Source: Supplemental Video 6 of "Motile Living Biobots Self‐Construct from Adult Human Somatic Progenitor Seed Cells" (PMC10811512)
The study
The authors grow Anthrobots, multicellular spheroids bearing cilia, from adult human bronchial epithelial cells that are not genetically modified. They characterise the spheroids' shape and behaviour, and also place them on other living human tissue in culture.

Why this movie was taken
It belongs to a set of time-lapse recordings of Anthrobots placed in damaged tissue. A confluent 2D layer of human neurons, derived from induced neural stem cells, was scratched mechanically to leave a long cell-free swath. An Anthrobot was then added and left free to behave without external control. Single greyscale transmitted-light view (exact optics not stated), with no fluorescent marker; the pale band crossing the field is the scratch and the textured areas on both sides are the neuron layer. Frames were taken every 2.5 s for about 2 min. Printed scale bar 200 µm; no clock. A companion movie shows another Anthrobot in the same kind of assay.

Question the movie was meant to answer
What does an Anthrobot do when placed in a scratched neuronal layer, and how does it relate to the scratch and its edges?

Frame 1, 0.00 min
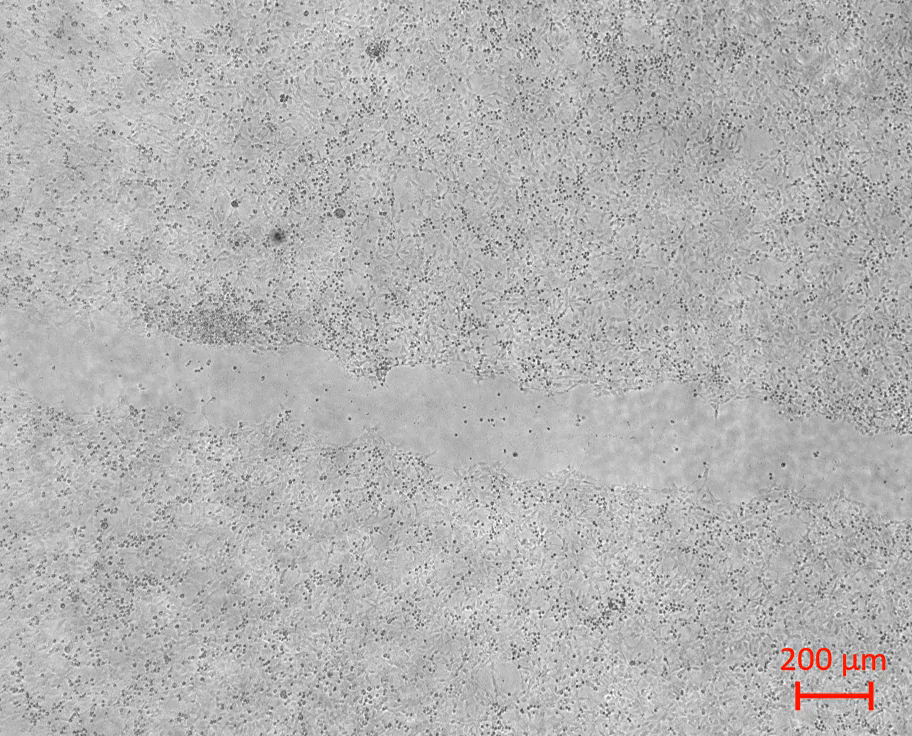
The system pairs two human tissues: a flat neuronal layer with a fresh mechanical wound, and an Anthrobot, a spheroid of airway epithelial cells. In the airway, dynein drives the beating of motile cilia, which push mucus along a fixed surface. When cilia face outward on a free spheroid, the same beating should push the spheroid through the medium, and its path should depend on how cilia are distributed and oriented. The experiment asks whether that self-propulsion takes the bot into the scratch, along its edges or over intact neurons. Nothing steers it, so contact, drag and local flow are the likeliest influences.

At the start, the neurons form a dense mat on both sides of a gap about 250 µm wide, which is still open along its whole visible length. The margins are ragged, with a few cells or processes jutting into the gap and a packed cell mass on one edge, probably layer pushed aside by the scratch. The small round bodies scattered over the mat and in the gap are probably rounded or dying cells and debris.

No Anthrobot is identifiable yet. A few dark, compact bodies above the mat, the largest roughly 40 µm across, could be a small bot or a loose clump; only sustained, independent movement would tell them apart.

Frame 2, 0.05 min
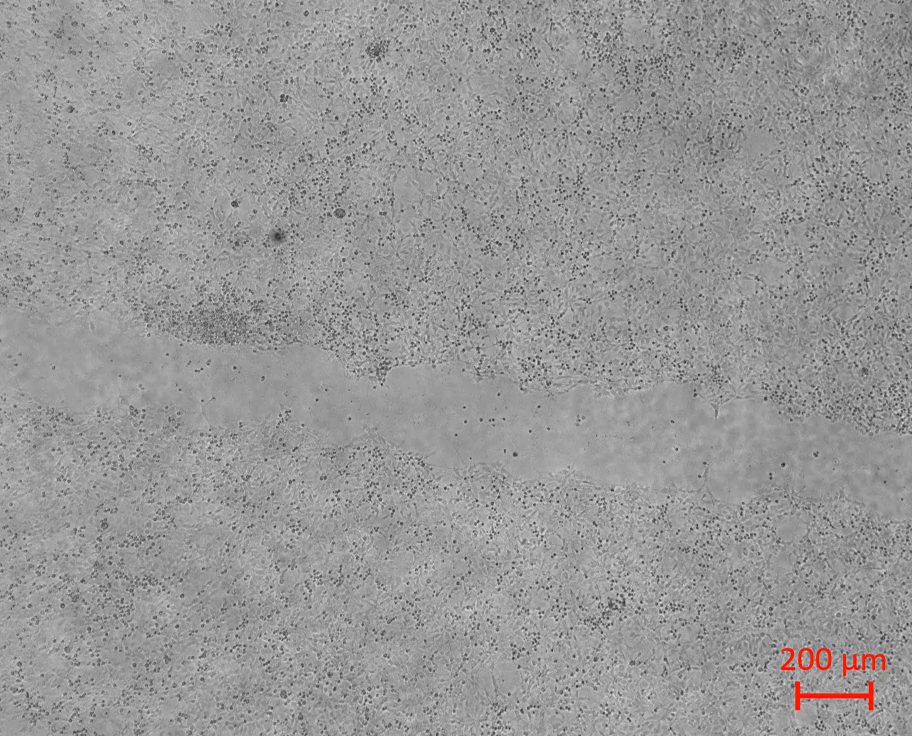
The wounded neuronal layer did not visibly change over these three seconds, and no Anthrobot has shown itself. The margins, the processes jutting into the gap and the packed cell mass all hold their places. That is expected, because cells crawl into a wound over minutes to hours. The darker field is a uniform drop in illumination or exposure, not a tissue response.

The stillness does weaken one earlier possibility. In other work, motile Anthrobots swim at roughly 5 to 50 µm/s, so even a slow one should shift by more than 10 µm between these frames. The dark, compact bodies above the mat stay put, so they are more likely settled clumps or debris, although a stalled or attached bot remains possible. The loose round cells in the gap do not drift either, so there is no sign of strong flow there from beating cilia. The bot is probably still outside the view.

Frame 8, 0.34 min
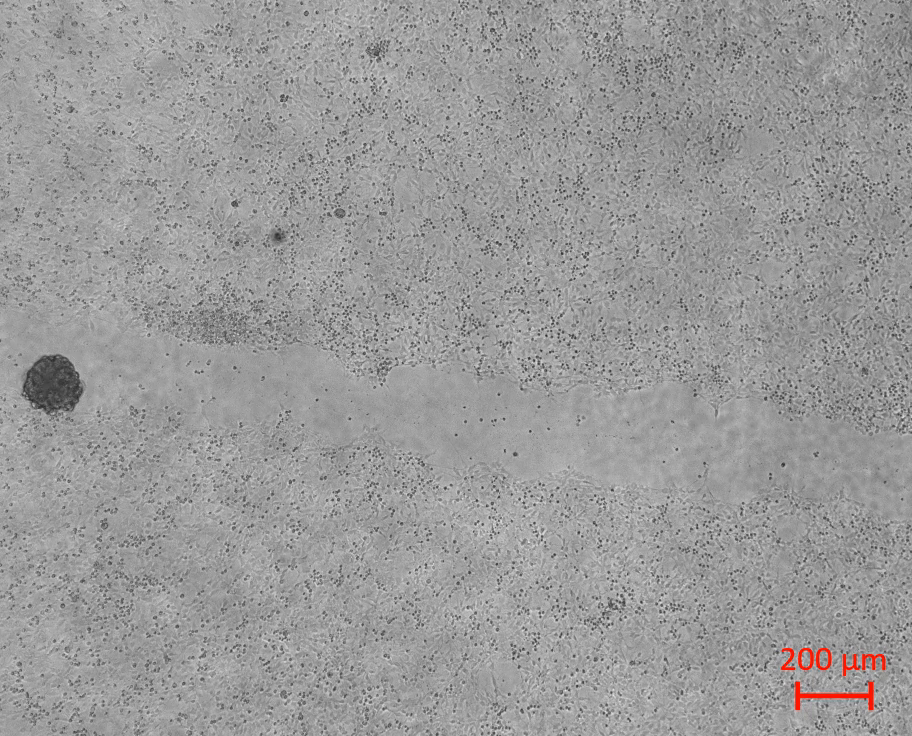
The Anthrobot has arrived, swimming into view already inside the scratch and moving lengthwise along it, so the earlier dark bodies, still motionless, were not this moving bot. It is a compact, lumpy spheroid about 160 µm across, occupying more than half the gap and overlapping one neuronal margin.

Its progress is uneven. After appearing at about 0.15 min it advances some 25 µm, nearly stalls for about six seconds, then covers roughly 140 µm by the next frame. That last step implies close to 50 µm/s, the top of the reported range, so a break in the recording or an outside nudge is possible. If the timing holds, the bot probably caught on the margin or substrate while its cilia kept beating, then broke free, or its ciliary thrust was briefly misdirected. Cilia are not resolved here.

Nearly all the small bodies in the gap hold still, which argues against a bulk current carrying the bot, though they may be attached. The neurons and scratch margins show no visible response.

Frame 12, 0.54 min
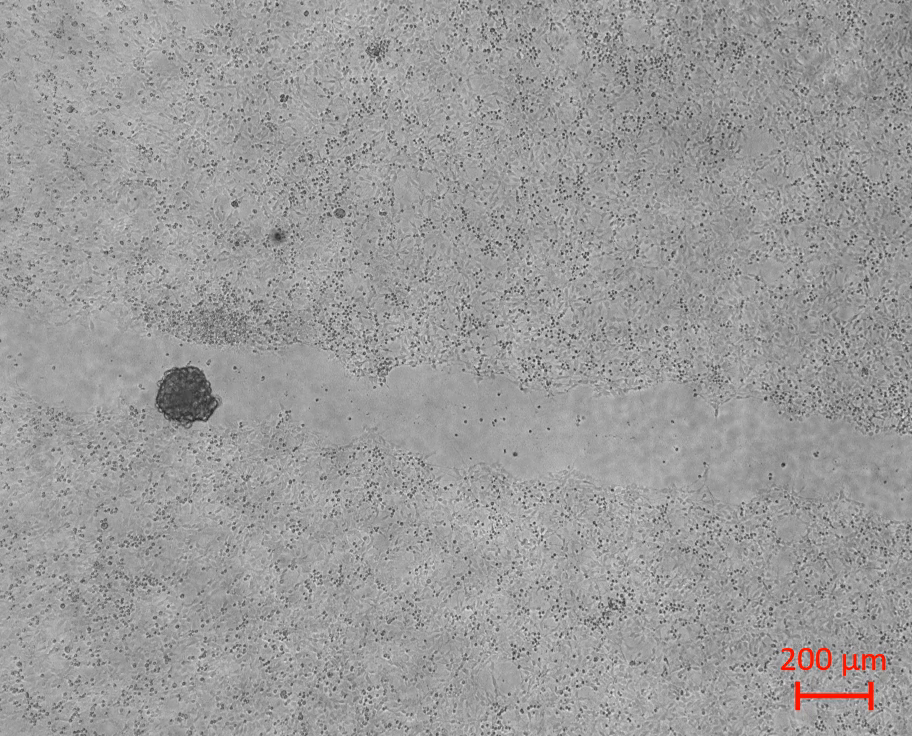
The Anthrobot keeps propelling itself lengthwise along the scratch, covering about 335 µm in 12 seconds, just under 30 µm/s. The pace again varies: it repeats a step near 50 µm/s, slows to about 30 and then 10, and recovers to just under 30. That second fast step makes a recording break or outside nudge a less likely explanation for the first. Most loose bodies ahead of it stay put, again favouring ciliary thrust over a current.

The bot stays along one neuronal margin, its flank on or just over the edge, rather than crossing the mat or centring in the gap. Contact or hydrodynamic drag near that edge probably guides it and causes the slowing, but a chance heading could give the same path so far.

A small cellular lobe becomes prominent on its leading side during the slow steps and then swings some 30° around the rim toward the neurons, so the spheroid is probably turning and tilting as it travels, as uneven thrust from its cilia would produce; a picked-up clump is possible. The neurons and wound margins show no visible tearing or closure.

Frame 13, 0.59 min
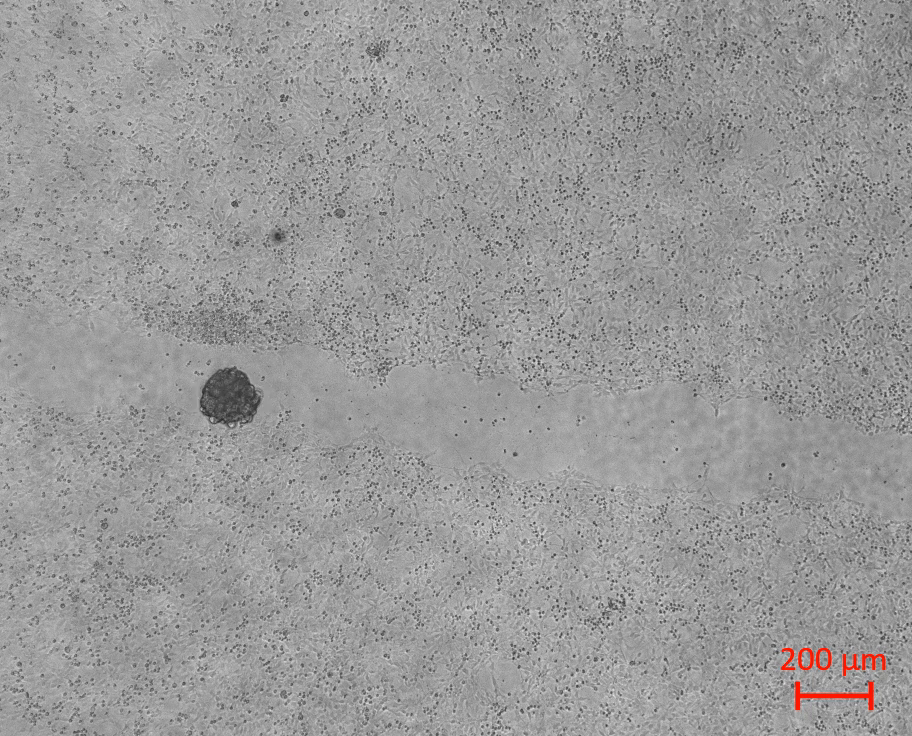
The Anthrobot keeps travelling lengthwise along the scratch, covering about 110 µm in roughly three seconds. At just under 40 µm/s it is still picking up after its slow spell, though not yet back at its fastest pace; recovery without any outside change suggests that stop-and-go travel is a real part of its behaviour. Its lower flank still grazes the same neuronal margin, consistent with edge guidance, although its nearly straight course would look similar without it.

The lobe stays on the leading side but shrinks to a low bump and moves some 25° around the rim toward the open gap, reversing its earlier swing. The spheroid therefore seems to be tilting back rather than turning steadily one way. Modestly unbalanced ciliary thrust or drag from the margin could cause this.

Small bodies beside the bot keep their places even as it passes within tens of micrometres, so many are probably attached. Their stillness is therefore weaker evidence against a bulk current than I suggested earlier. The neuronal margin behind the bot shows no visible tearing or closure.

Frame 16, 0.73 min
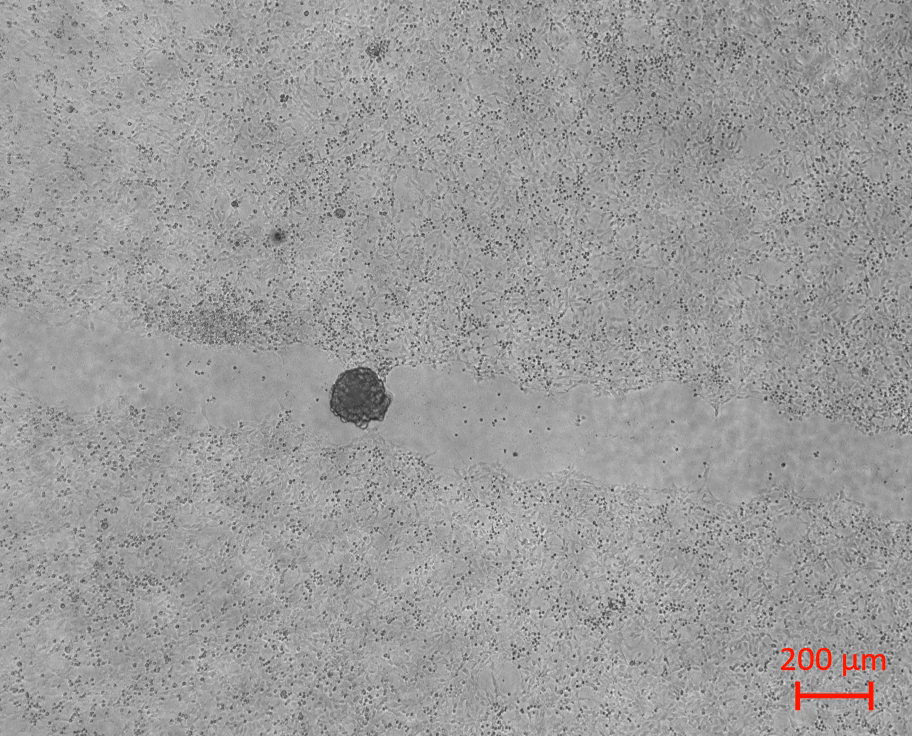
The Anthrobot keeps swimming down the scratch, covering about 330 µm in roughly eight seconds. Its speed goes from about 45 µm/s to under 30, then recovers to about 40, without a stall.

Its almost straight path now separates from the neuronal margin it had been grazing, because the scratch slants away beneath it. The bot now lies close to the opposite side, where its flank meets or overlaps a small lobe of neurons jutting into the gap. This weakens my earlier edge-guidance idea: a fixed balance of ciliary thrust, holding a steady heading, explains the path better. Slowing in the open gap also suggests that margin drag is not the only cause of its speed changes.

The leading side carries a pointed lobe again after looking blunter midway, while small rounded bumps stay along the lower rim. The bot travels more than 100 µm in its last step while showing almost the same surface, so it is swimming or sliding with slight tilting, not rolling over the substrate.

One small body on the scratch floor, uncovered after the bot passed over it, lies some 12 to 15 µm farther along the direction of travel. The bot, or fluid dragged with it, probably pushed it, so not every body is firmly attached. The touched neurons are partly hidden, so any shift cannot yet be judged.

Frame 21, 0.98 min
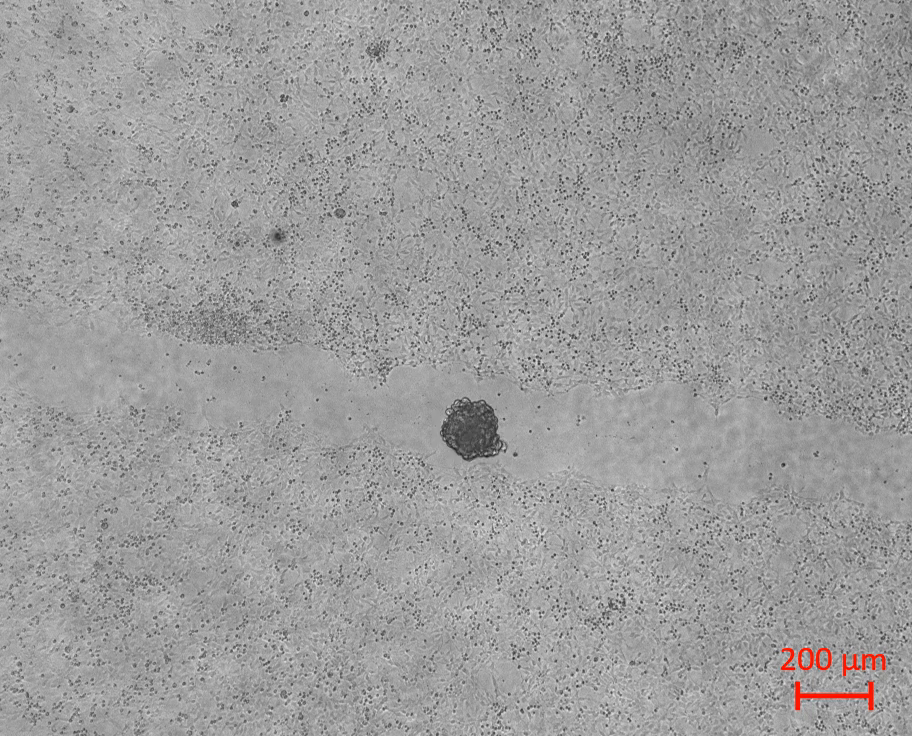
The Anthrobot swims clear of the neuronal lobe, then almost stops inside the scratch. It first travels at about 35 to 45 µm/s, drops abruptly to about 15, then creeps at roughly 5 µm/s for the last six seconds. The lobe it touched or overlapped reappears attached and nearly in place. It lies about 2 µm farther along the scratch than at the start, but most of that slow creep came before the bot arrived, so it is probably the neurons' own movement or tension. This passing contact therefore neither dislodged those neurons nor visibly held the bot back.

As it stalls, the bot turns. A cellular lobe emerges on its leading side and rotates toward the neuronal margin it grazed earlier, while small cells bulge from the opposite rim, so the whole body is tilting. Its residual drift bends the same way. The fixed thrust balance I favoured therefore no longer covers the whole path. Probably the turning redirects ciliary thrust, or the underside snags on the bare substrate or attached debris while cilia keep pushing. The nearby margin could add drag, but no clear contact is visible. Cilia may also have weakened; their beating is not resolved.

The scratch shows no visible closure.

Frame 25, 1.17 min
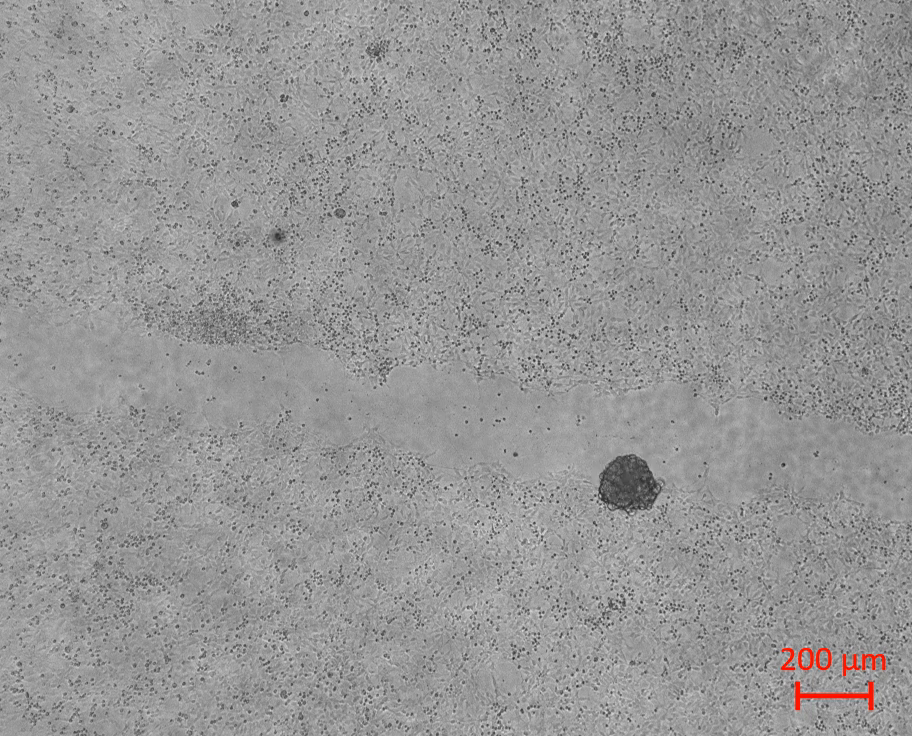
The Anthrobot regains speed and steers out of the gap onto the neuronal margin it had left earlier, ending up straddling the edge. It leaves its stall at about 40 µm/s, reaches roughly 55 while turning toward the neurons, then slows to about 30 and 20 as its flank passes onto the mat. Quick recovery makes lasting loss of ciliary beating unlikely.

The bot passes over a compact body on the scratch floor and leaves it in place, so that body is probably attached and did not hold the bot back. One of a nearby pair of smaller bodies instead reappears about 10 µm farther along the direction of travel, so weakly held material is pushed forward and would hardly stop the bot. Both outcomes weaken the debris-snag idea. The leading lobe stays fully exposed through the first fast step and drops out of the outline only in the next, then reappears late in the slowdown. The exposed lobe is therefore compatible with fast travel, and the later change shows the body tilting.

Once over the edge, its heading swings back to roughly lengthwise. Drag or contact with the neurons probably contributes, reviving edge guidance as an intermittent influence, though further tilting could do the same. The neurons show no visible displacement.

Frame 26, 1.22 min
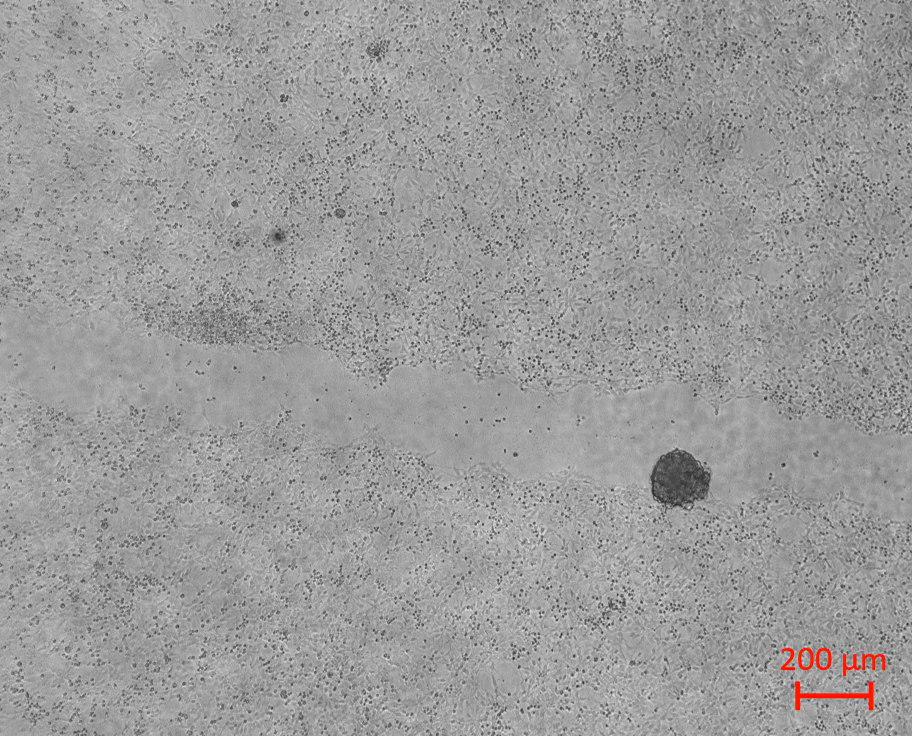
The Anthrobot breaks back into a fast run along the wound edge, covering about 130 µm in roughly three seconds, near 45 µm/s, after slowing to about 20 on the neurons. Its heading is now nearly straight and slightly toward the gap. Because the margin slants away beneath it, less of its flank overlies the mat. Lower drag over bare substrate could explain the recovery, but the bot still overlaps the edge, so contact with neurons does not by itself keep it slow. A small tilt may also have realigned its ciliary thrust: the leading lobe has flattened into a blunter face.

This departure from the margin resembles the earlier one and favours intermittent edge contact over sustained edge following. The neurons uncovered behind the bot remain as a continuous margin, with no visible tearing. Its leading side now reaches a thin neuronal process jutting into the gap, so whether that process is disturbed cannot yet be judged.

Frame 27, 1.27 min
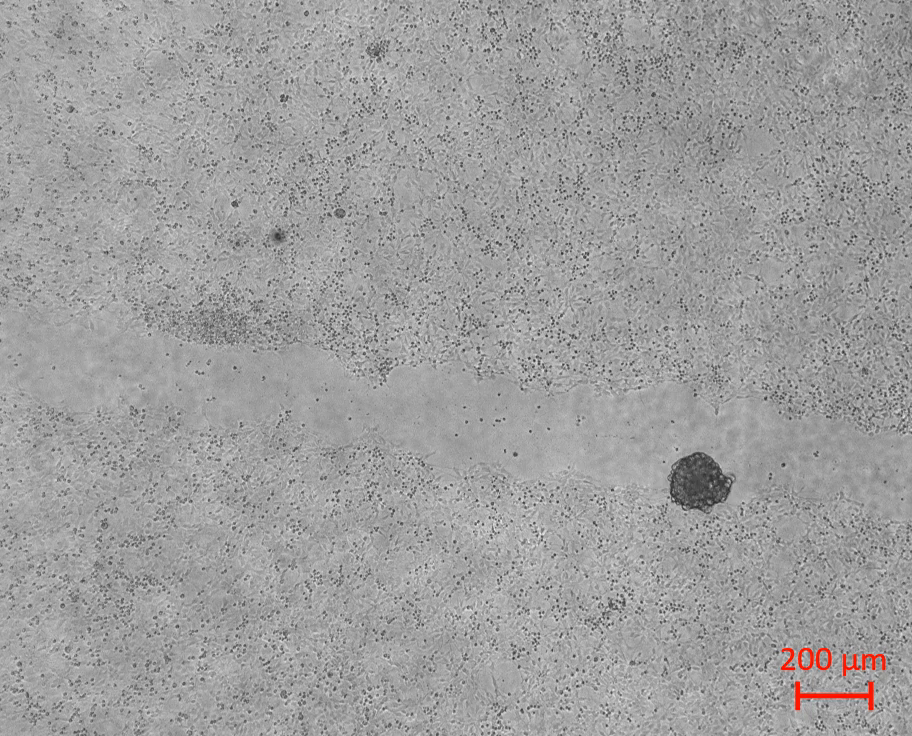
The Anthrobot slows again on the wound edge, advancing only about 50 µm in roughly three seconds, or 15 to 20 µm/s, after its run near 45. It still heads lengthwise, bending slightly toward the neurons, with its lower flank overlying the margin.

A pointed cellular lobe, about 25 µm long, re-emerges from its blunt leading face, and the bot shows nearly the same surface as in its first slow spell beside the margin. It is therefore probably rocking about a preferred orientation, not rolling over, although whole turns between frames would be missed. The lobe also emerged or reappeared during earlier slowdowns and flattened in fast runs between, so tilting may turn cilia out of line with travel. The link is loose, because the bot earlier ran fast with a lobe in front. Drag from neurons beneath could equally slow and tip it.

The thin process it reached is now covered, so its fate stays unknown. Two small bodies uncovered just behind the bot sit where they did before it arrived, so they are attached debris or cells, not shed from it. The exposed neuronal margin looks intact.

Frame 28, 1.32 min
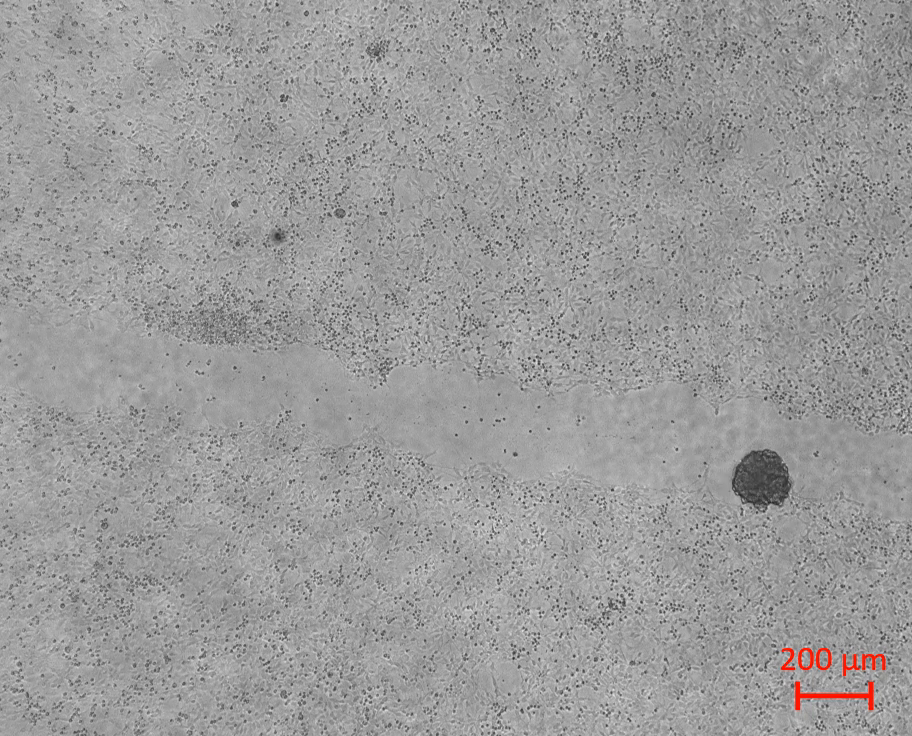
The Anthrobot bursts forward again along the wound edge, covering about 160 µm in roughly three seconds. At about 55 µm/s, this is its fastest step so far. Its heading is nearly lengthwise, with its lower flank still over the neuronal margin, so edge contact alone again fails to explain the preceding slowdown.

The pointed lobe has left the leading outline, which is now rounded, while small bumps remain along the lower rim. The surface in view closely matches that in an earlier fast run in the gap. Fast and slow travel thus seem to go with two recurring postures, as a body rocking back and forth would show. Rocking could bring cilia back into line with travel, or faster swimming could itself tip the body; which came first cannot be told, and cilia remain unresolved.

The thin neuronal process hidden beneath the bot is visible again, still joined to the margin and pointing into the gap. The passage therefore did not tear it away, though slight bending cannot be excluded. The two small bodies uncovered earlier stay fixed, so they are probably attached, not drifting in the bot's wake.

